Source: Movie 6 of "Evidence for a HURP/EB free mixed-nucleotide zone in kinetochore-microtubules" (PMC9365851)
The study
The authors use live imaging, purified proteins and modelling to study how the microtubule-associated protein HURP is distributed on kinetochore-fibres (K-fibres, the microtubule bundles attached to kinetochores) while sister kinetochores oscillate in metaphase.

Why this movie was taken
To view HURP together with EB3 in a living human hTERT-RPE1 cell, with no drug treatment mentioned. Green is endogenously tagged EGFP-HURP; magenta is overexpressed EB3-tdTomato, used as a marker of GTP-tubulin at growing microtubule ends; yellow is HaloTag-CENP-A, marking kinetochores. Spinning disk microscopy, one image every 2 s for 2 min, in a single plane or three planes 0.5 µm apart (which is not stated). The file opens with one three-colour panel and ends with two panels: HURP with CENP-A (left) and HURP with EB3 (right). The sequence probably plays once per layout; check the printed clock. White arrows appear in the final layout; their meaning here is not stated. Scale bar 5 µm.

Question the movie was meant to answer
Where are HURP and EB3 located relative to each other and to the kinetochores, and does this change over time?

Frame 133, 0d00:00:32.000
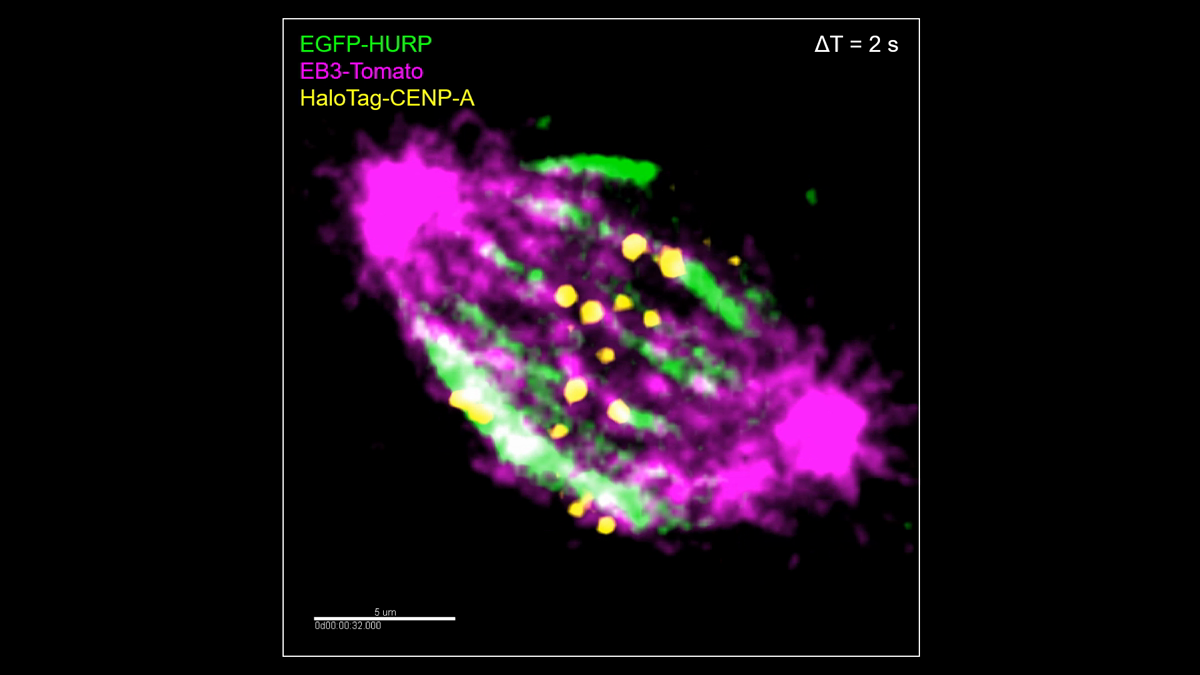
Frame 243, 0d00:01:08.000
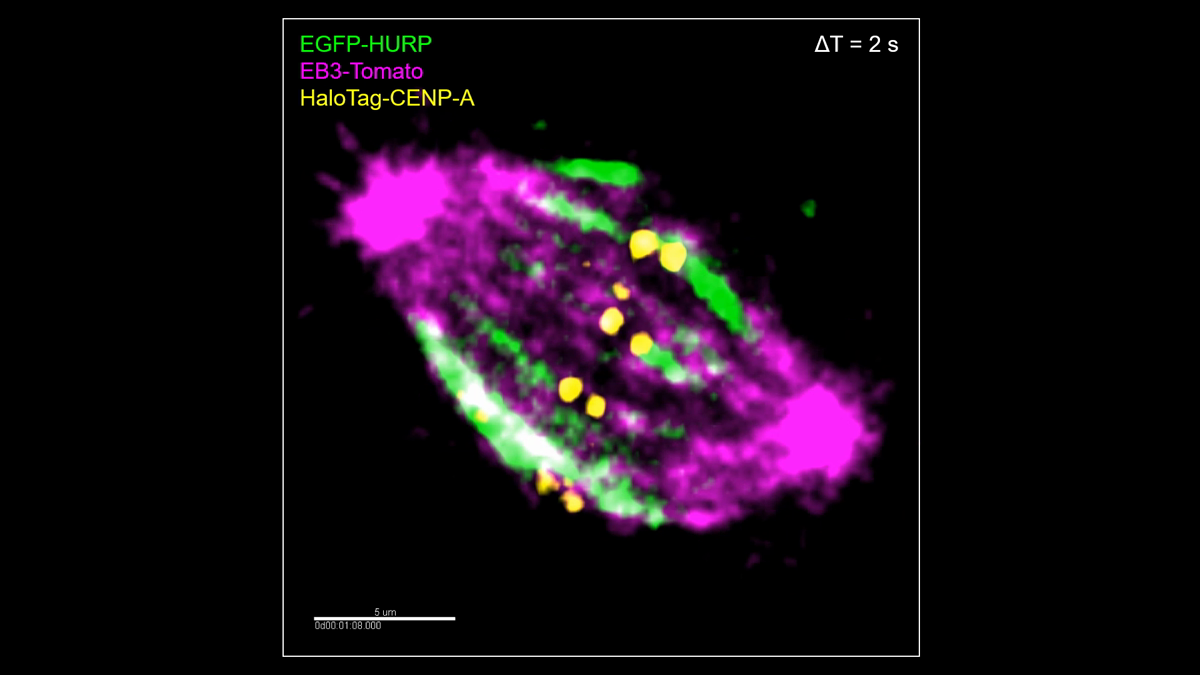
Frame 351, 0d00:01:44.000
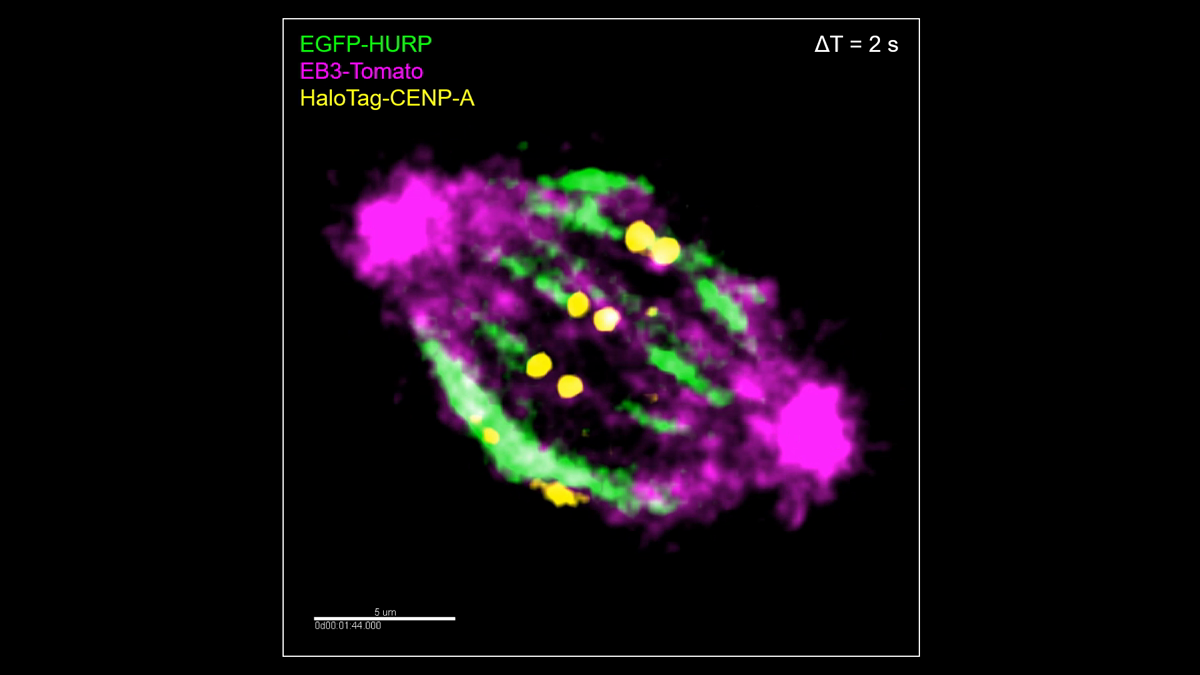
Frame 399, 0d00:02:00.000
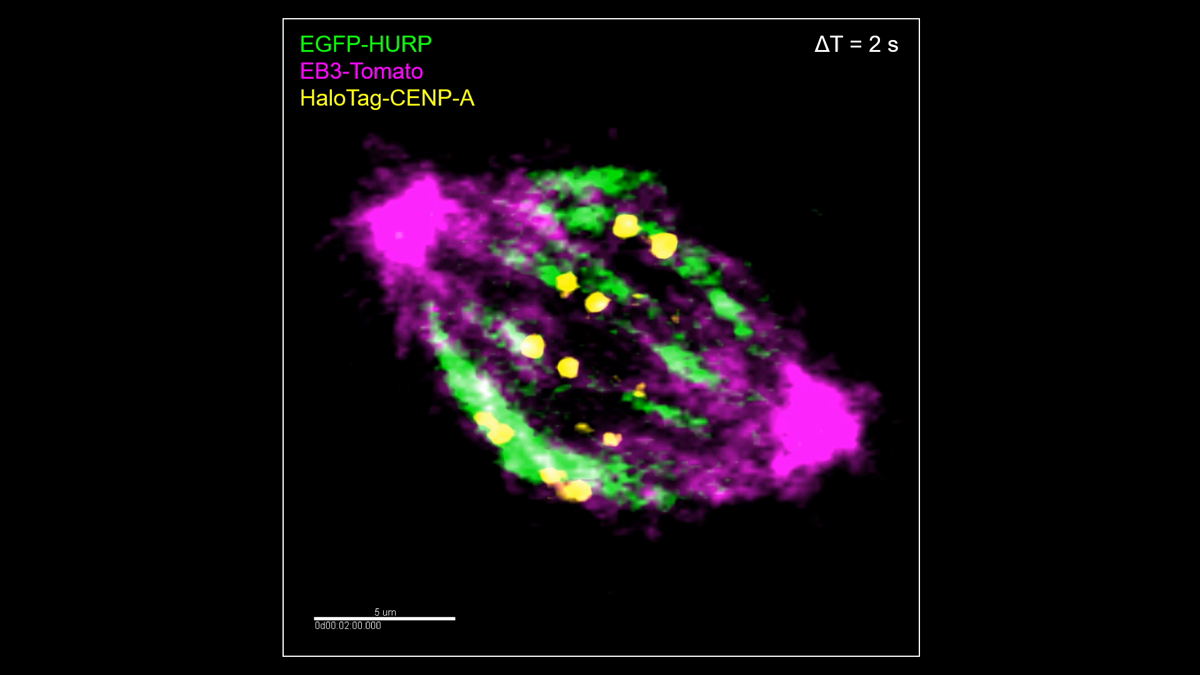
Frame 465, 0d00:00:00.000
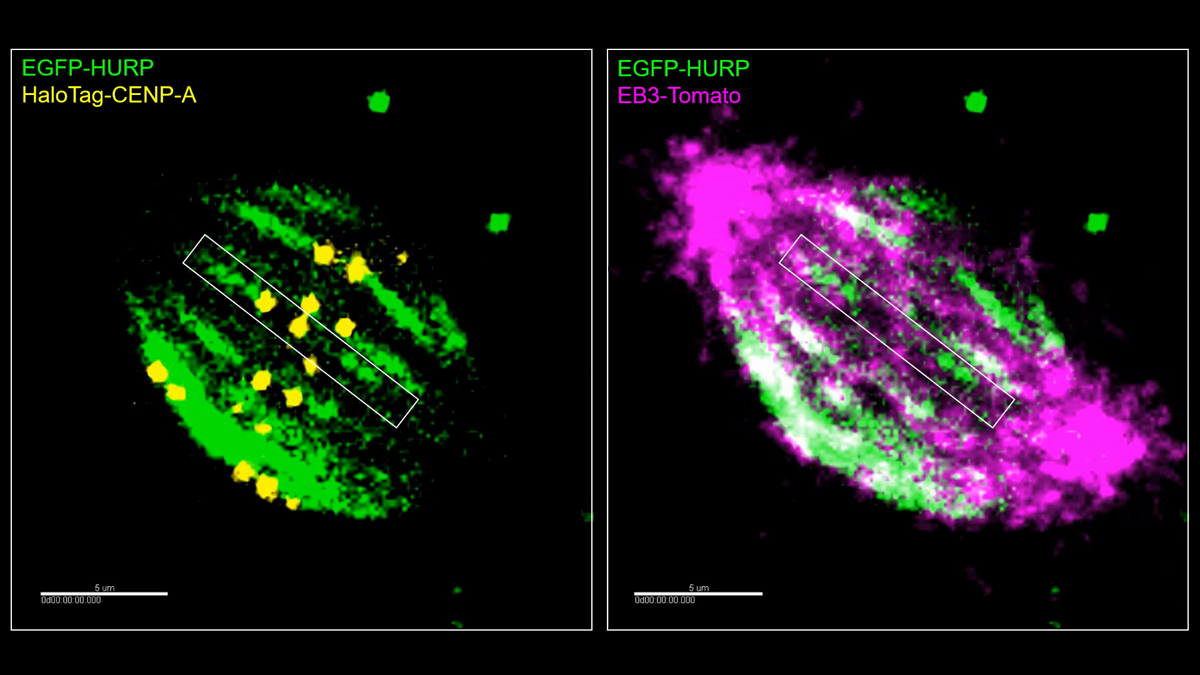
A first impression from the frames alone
Trailing K-fibres carry a long stretch poor in both EB3 and HURP. Seen: EB3 is raised only within about 0.5 µm of each trailing sister, while HURP begins up to about 2-2.6 µm away, so much of the intervening fibre is dim for both. If HURP simply bound all lattice outside the GTP-rich end, the two zones should abut. Inference: newly grown K-fibre lattice may pass through an intermediate state, such as mixed GTP/GDP or GDP-Pi tubulin or a distinct lattice conformation, that neither protein prefers. Slow HURP loading, competition from another K-fibre protein, or a fibre leaving the focal plane could also produce it. Two neighbouring pairs show it together, but this is one cell and the second layout is a replay.

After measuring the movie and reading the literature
Growing kinetochore fibres leave a HURP-poor stretch
As a chromosome pair moves, the fibre growing behind it often shows the protein EB3 only at its tip and HURP only 1-3 µm further back, leaving a stretch poor in HURP and without extra EB3, which is the source paper's own headline result.

When sister kinetochores move, the fibre behind the trailing sister must grow. The first reader saw EB3 only at the tip of this fibre, HURP only some way back, and a stretch poor in both. The pattern is in the pixels, and it is the headline of the source paper. The movie does not establish its cause: there is no tubulin label and no measure of nucleotide state.

On the central right fibre, EB3 forms a spot about 0.6 µm wide beside CENP-A, while the HURP edge recedes from 0.8 µm at 88 s to 2.2 µm at 108 s, then becomes noisy. EB3 falls from 159 at the tip to 72 in the gap in 14 of 14 frames. The lower right fibre agrees in 17 of 19, though its stripe lies off-axis.

I then compared trailing and leading periods for five pairs, ten fibres, in this cell and in Movie 7. HURP near the kinetochore is lower when trailing on ten of ten. A clear gap fills most trailing frames on six of ten. EB3 at the tip exceeds that in the gap in 197 of 215 trailing frames, but also in 117 of 215 leading frames, so the spot is not exclusive to trailing sisters.

One result cuts against the stronger reading. In 119 trailing frames with a HURP gap, EB3 in the gap was below EB3 further along the fibre in only 64, and below the neighbouring spindle in only 46. EB3 is at baseline nearly everywhere but the tip, as expected if K-fibres grow too slowly for comets. Missing HURP defines the gap. A state that repels both proteins remains an inference.

The best explanation is new lattice that HURP binds poorly, with the older stripe left behind. On the central fibre the edge stayed almost still relative to the pole, but not on the lower one. HURP's preference for GDP lattice supports a nucleotide effect. A referee noted the lack of direct evidence, and the paper's model already places the HURP peak about 1 µm out with no zone at all. Slow loading sits poorly with ~10 s FRAP recovery. Focus loss is unlikely given the paper's 3D and tubulin-stained data.

The paper reports this fully: title, text citing this movie, Fig. 4D and 4E, Fig. 7. The reader's suggested tests on GDP and GTP-like lattices and on growth speed are also there. The finding is correct and already published.

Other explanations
1. Slow HURP loading on new lattice, with no special state. For: the central stripe edge stays almost still (1 of 2 fibres), and the model gives part of the offset with zone length zero. Against: FRAP recovery is ~10 s, shorter than the ~30 s gap; the paper's fitted zone is 1.53 µm. About 0.2 as the sole cause.

2. A modification or another bound protein excludes HURP. For: a referee raised modifications and other regulation. Against: Parthenolide lowered detyrosination without widening gaps; taxol argues against acetylation. Other proteins untested. About 0.25.

3. Fibre out of focus. Not testable here without tubulin. Against: tip and stripe are both visible, the effect depends on direction on 10/10 fibres, the paper finds it in 3D volumes (69 pairs), and Fig. 1E,G show it with tubulin staining. It may affect the off-axis lower fibre. About 0.05.

4. Display clipping. It exaggerates the emptiness; the paper's unclipped average is a dip, not zero. It cannot give a direction-dependent edge. About 0.05 as the sole cause.

These overlap; the numbers are not meant to sum to one.

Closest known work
Nearest: PMC9365851, the source (text passages and figures opened). Same cell, same zone, same interpretation, plus in vitro binding and a model. Left as new: nothing in the phenomenon; only my comparison of EB3 in the gap with stripe and flank, which weakens the inference.
PMC4457160 (opened in passages): eGFP-EB3 in HeLa, 12% higher on anti-poleward kinetochores, and K-fibres too slow for comets. Same EB3 behaviour; no HURP.
PMC10361663 (opened in passages): HURP dynamics, citing the source; no EB gap in those passages.
PMC11549086 (opened in passages): HURP and Kif18A, citing the source; no HURP/EB zone in those passages.
PMC2761489 (listing only): EB1 recognises nucleotide state in vitro.

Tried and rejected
A straight profile on the sister axis for the lower pair missed its stripe; rotating by 10 degrees recovered it. EB3 specifically depleted in the gap: tested on two fibres, then ten; not supported, though the same profiles detect the EB3 tip in 197/215 trailing frames. EB3 tip exclusive to trailing sisters: rejected, 117/215 leading frames also have tip > gap. A stationary stripe edge as a general rule: rejected, 1 of 2 fibres. The second layout as an independent sample: rejected, it is a replay. Focus loss as the main cause: judged unlikely from the paper's 3D and tubulin data, not tested here.

